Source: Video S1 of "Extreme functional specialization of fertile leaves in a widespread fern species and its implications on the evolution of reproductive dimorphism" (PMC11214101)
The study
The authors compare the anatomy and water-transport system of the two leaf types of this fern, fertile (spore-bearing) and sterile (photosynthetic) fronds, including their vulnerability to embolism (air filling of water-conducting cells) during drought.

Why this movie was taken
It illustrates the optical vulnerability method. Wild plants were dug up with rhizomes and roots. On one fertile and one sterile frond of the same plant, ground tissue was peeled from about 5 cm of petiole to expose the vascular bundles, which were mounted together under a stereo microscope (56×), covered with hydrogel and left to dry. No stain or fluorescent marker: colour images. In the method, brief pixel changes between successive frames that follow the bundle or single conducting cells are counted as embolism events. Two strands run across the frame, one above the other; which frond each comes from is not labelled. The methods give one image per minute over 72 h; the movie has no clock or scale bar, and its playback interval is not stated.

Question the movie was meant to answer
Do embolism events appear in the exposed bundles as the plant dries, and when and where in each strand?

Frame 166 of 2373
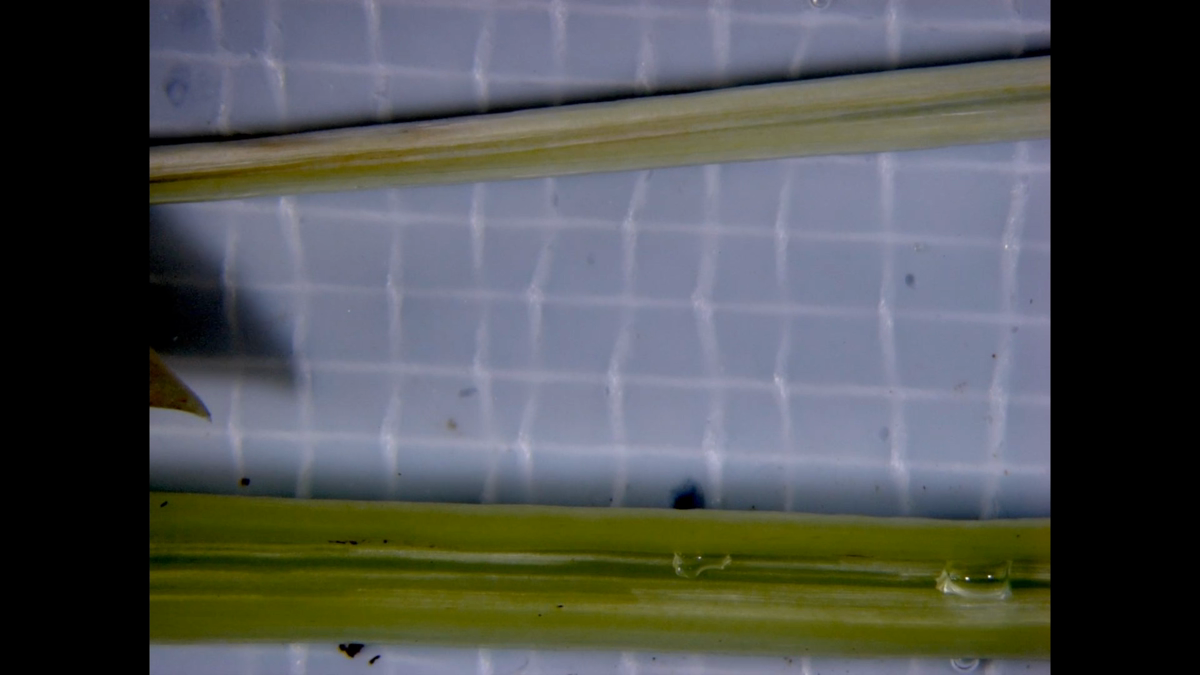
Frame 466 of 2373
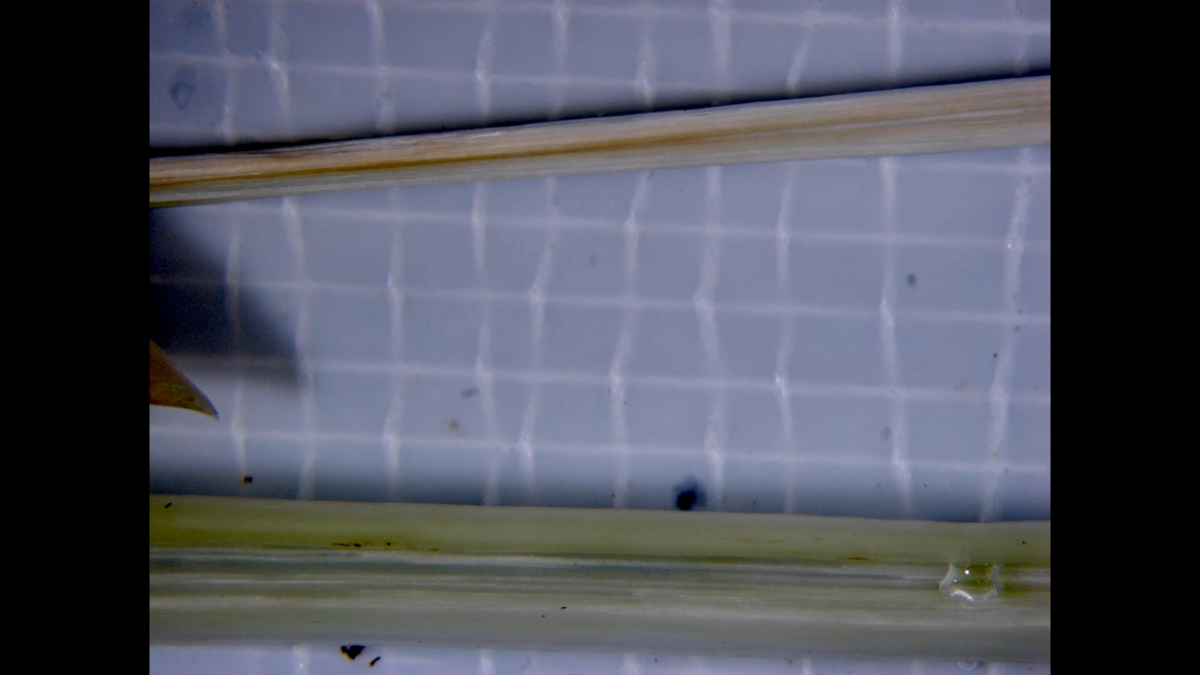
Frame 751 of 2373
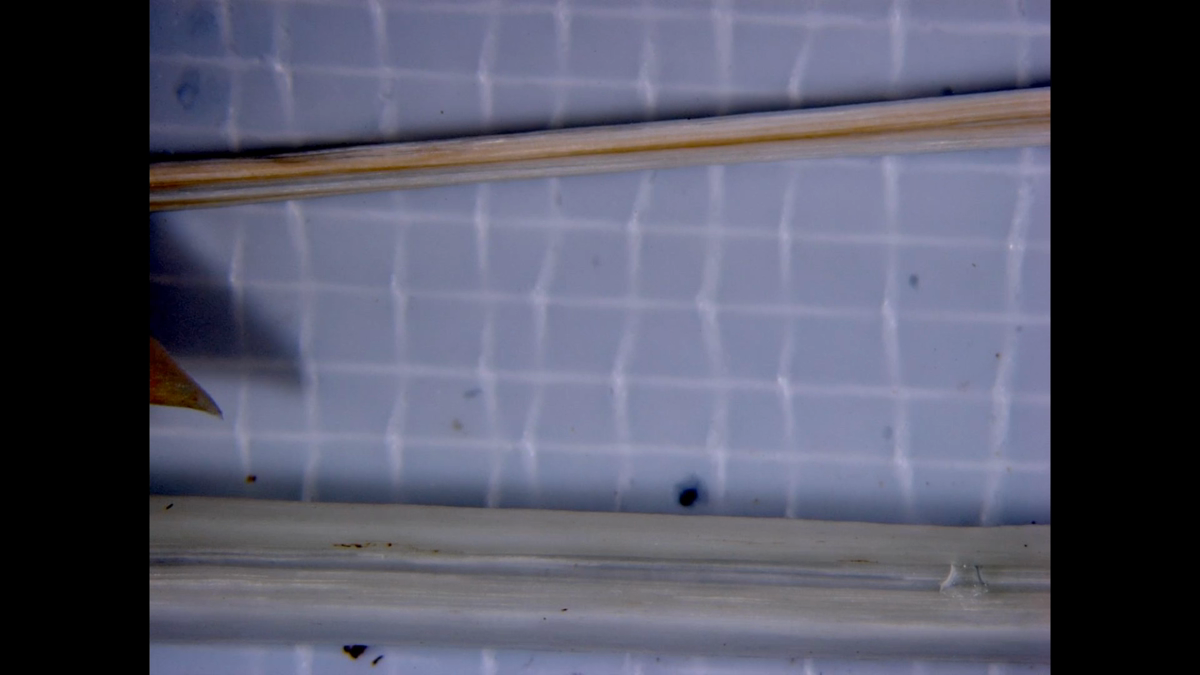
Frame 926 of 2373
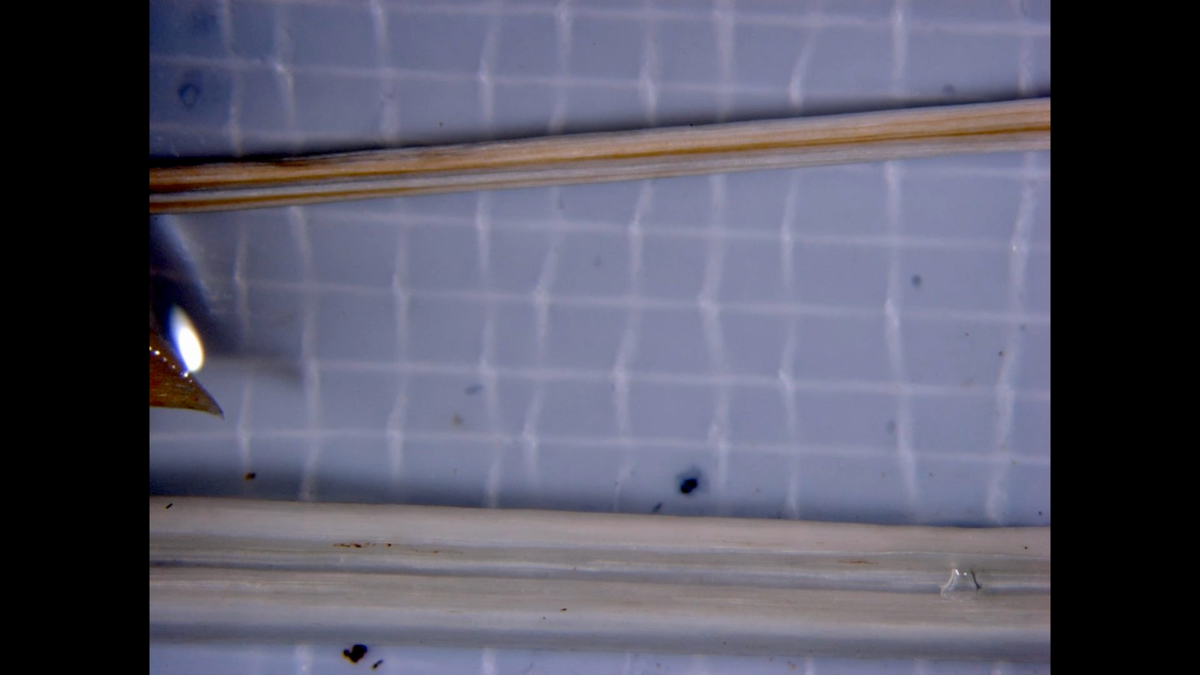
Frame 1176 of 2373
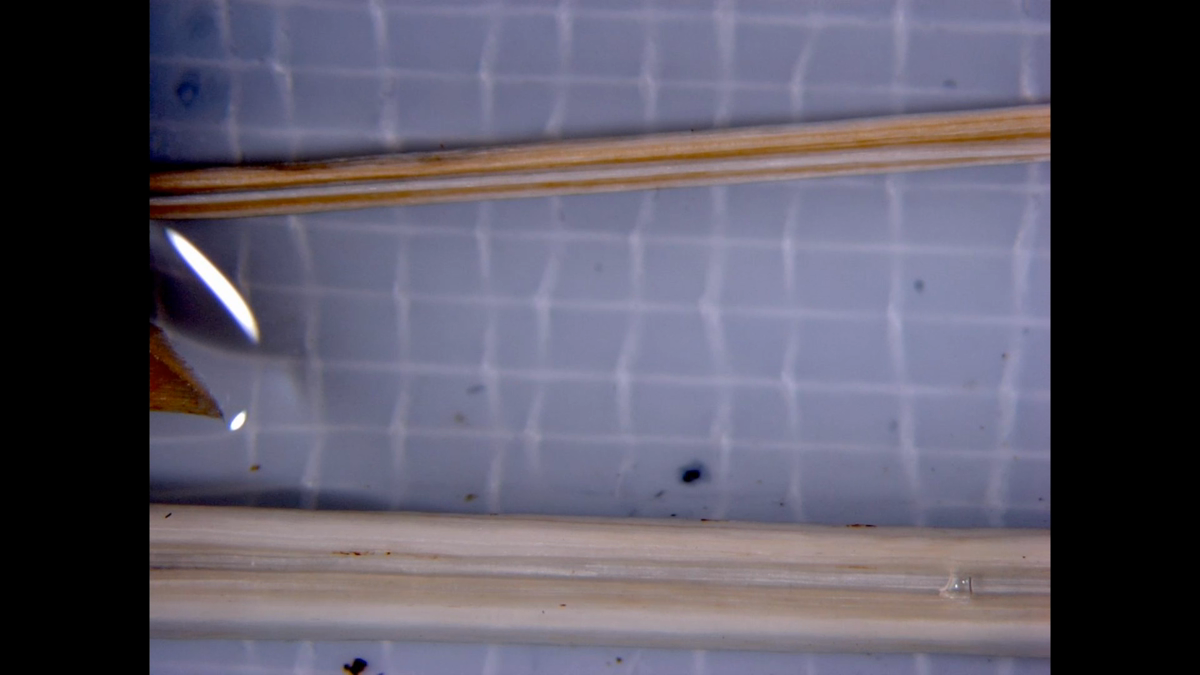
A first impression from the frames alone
Air-entry-like steps come before the soft tissue collapses. The notes log more than twenty sudden, lasting lengthwise brightenings between about 193 and 1149, while the strand hardly narrows until after 926 and narrows mainly after 1300. The contact sheets agree: the strand is pale and streaked but still broad at 926, and clearly narrower with an amber core by 1476. If the bands are tracheids, conduits fail while the surrounding living cells still hold most of their volume, so the soft tissue gives little capacitance protection. If they are sheath or endodermal gaps, the optical method would be counting non-xylem events.

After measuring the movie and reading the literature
Sudden brightenings start before one strand narrows
In one drying sterile-frond strand of this fern, 19 of 34 bursts of sudden lengthwise brightening came while the strand was within about 3% of its starting width, but the fertile-frond strand beside it was already shrinking during its own bursts.

As a fern petiole dries, do its water pipes fill with air before or after the soft tissue shrinks? This movie cannot test tissue identity, gas or water content, and the order the reader saw holds in only one of its two strands.

In the lower strand, labelled Sterile in Figure 1c, lasting brightenings run lengthwise from frame 193. With local motion removed there are 34 episodes, 19 of them by frame 1009 and 25 by 1300; by area, 69% by 1009. None of opposite sign occurs by 1009, and the gel background gives none of either sign. The early steps are real. After 1009 there are 13 opposite-sign episodes, so later counts are partly movement.

Width near x=560 stayed at 140-145 pixels from 161 to 1001, then fell to 131 at 1101, 124 at 1301 and 88 at 1801. Two specks, needing no edge detection, were 65.4 pixels apart at 173, 63.8 at 1001 and 57.1 at 1049. The onset is less sharp than this suggests. Break fits in 13 columns have a median of 880 and range 670-1140, and one column lost 4% between 601 and 1001. Only the 12 episodes before 670 safely precede all fitted narrowing. Steps also tend to move from centre outward: strongly for 27 large components (rho 0.68), weakly for all 74 (0.30). Figure 1c's colours already show this.

The interpretation is weaker. The authors assume that pixel changes following the bundle are embolism, and core streaks fit. But many bands are 20-35 pixels tall in a 145-pixel strand, and the late ones sit at the rim, where sections show few tracheids (inference). In another fern, air gaps form between stele and endodermis beside embolised xylem. Some outer bands could be such gaps.

Constant width does not show that living cells kept their water: the strand fades from green to grey meanwhile, depth is unseen, and gel may hold the outline. The fertile strand had lost about a fifth of its width by frame 401, with half its steps by 377. That speaks against a general statement that soft tissue gives little protection.

The paper reports the steps and plots them against water potential, but not against width. Nearest known is Eucalyptus, where cavitation is followed by rapid shrinkage; soybean roots show the reverse. What is left as new is the order in one fern strand: a new case of a known kind. MicroCT and sections of matched bundles from both fronds, before and after narrowing, would settle it.

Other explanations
1. Some steps, chiefly outer bands, are non-xylem gas (stele-endodermis gaps, sheath, residual parenchyma): about 45%, compatible with air entry in the core. FOR: broad, at the rim; such gaps form beside embolised xylem in a fern stipe by microCT. AGAINST: full-length and abrupt. Untested here.

2. Gel and mounting hold the outline, and the acceleration near 1010 reflects gel thinning: about 45% as a contributor. FOR: roughly synchronous along the strand; receding gel surface in view from ~881. AGAINST: the fertile strand shrank throughout in the same gel; local background brightness shows no single break at 1010. The gel itself was not measured.

3. Noise, flicker, splice: under 3% for steps before 1009 (0 background, 0 opposite-sign). Movement does contaminate later steps (13 opposite-sign episodes after 1009).

4. Shrinkage precedes the steps: rejected for the first 11-12 of 34 episodes in the lower strand; a slow loss of up to 4% may overlap episodes between ~670 and 1009. Supported in the upper strand.

5. Thickness lost first, invisible from above: cannot be excluded.

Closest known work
Nearest: PMC10022613 (opened passages), Eucalyptus viminalis leaves: cavitation, leaf width and damage together; minor-vein cavitation coincides with the breakpoint of rapid shrinkage, midrib cavitation precedes damage. Same: air entry, then faster shrinkage. Differs: angiosperm leaf, water potential and damage measured. Left as new: the same order seen in one exposed fern petiole bundle, and not in its neighbour.
- PMC8566288 (opened passages), Pleopeltis fern stipe, microCT: 93.1% of xylem area embolised within 3 h, when the stele also shrank from the endodermis leaving air gaps. Same: fern petiole. Differs: coarse time points, order not resolved, desiccation-tolerant species.
- PMC13181395 (opened passages), soybean fine roots: reverse order, over 76% of shrinkage by P12.
- PMC12223502 (opened passages), conifers: optical method overestimates vulnerability; not about non-xylem bands.
- PMC11214101 (source, opened).

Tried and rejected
- Gradient edge tracker jumped between boundaries at x=400 (noisy from ~501, lost after 1193) and at x=260 after 1400; its x=260 values before that are kept because they speak against a perfectly flat width.
- Colour-edge width failed at x=260 and 400 in the grey phase, and at x=540, 620, 680 and 720 gave outlying values.
- A sharp onset at 1010 as the only onset: weakened by break fits at median 880.
- "Four fifths before narrowing" as the headline: replaced by 19 of 34 episodes and 69% of area after motion correction.
- Upper-strand colour edge was noisy; replaced by dark rim to lower edge, which may include shadow. Upper step detection is less certain because that strand moves, and its positive steps had no opposite-sign control.
- Speck 'low543' not used (lost by 1201).
- Gel front as a sharp trigger: no clear answer.
- Single-tracheid length test: no scale bar.
- Nine literature searches found no direct match in ferns.

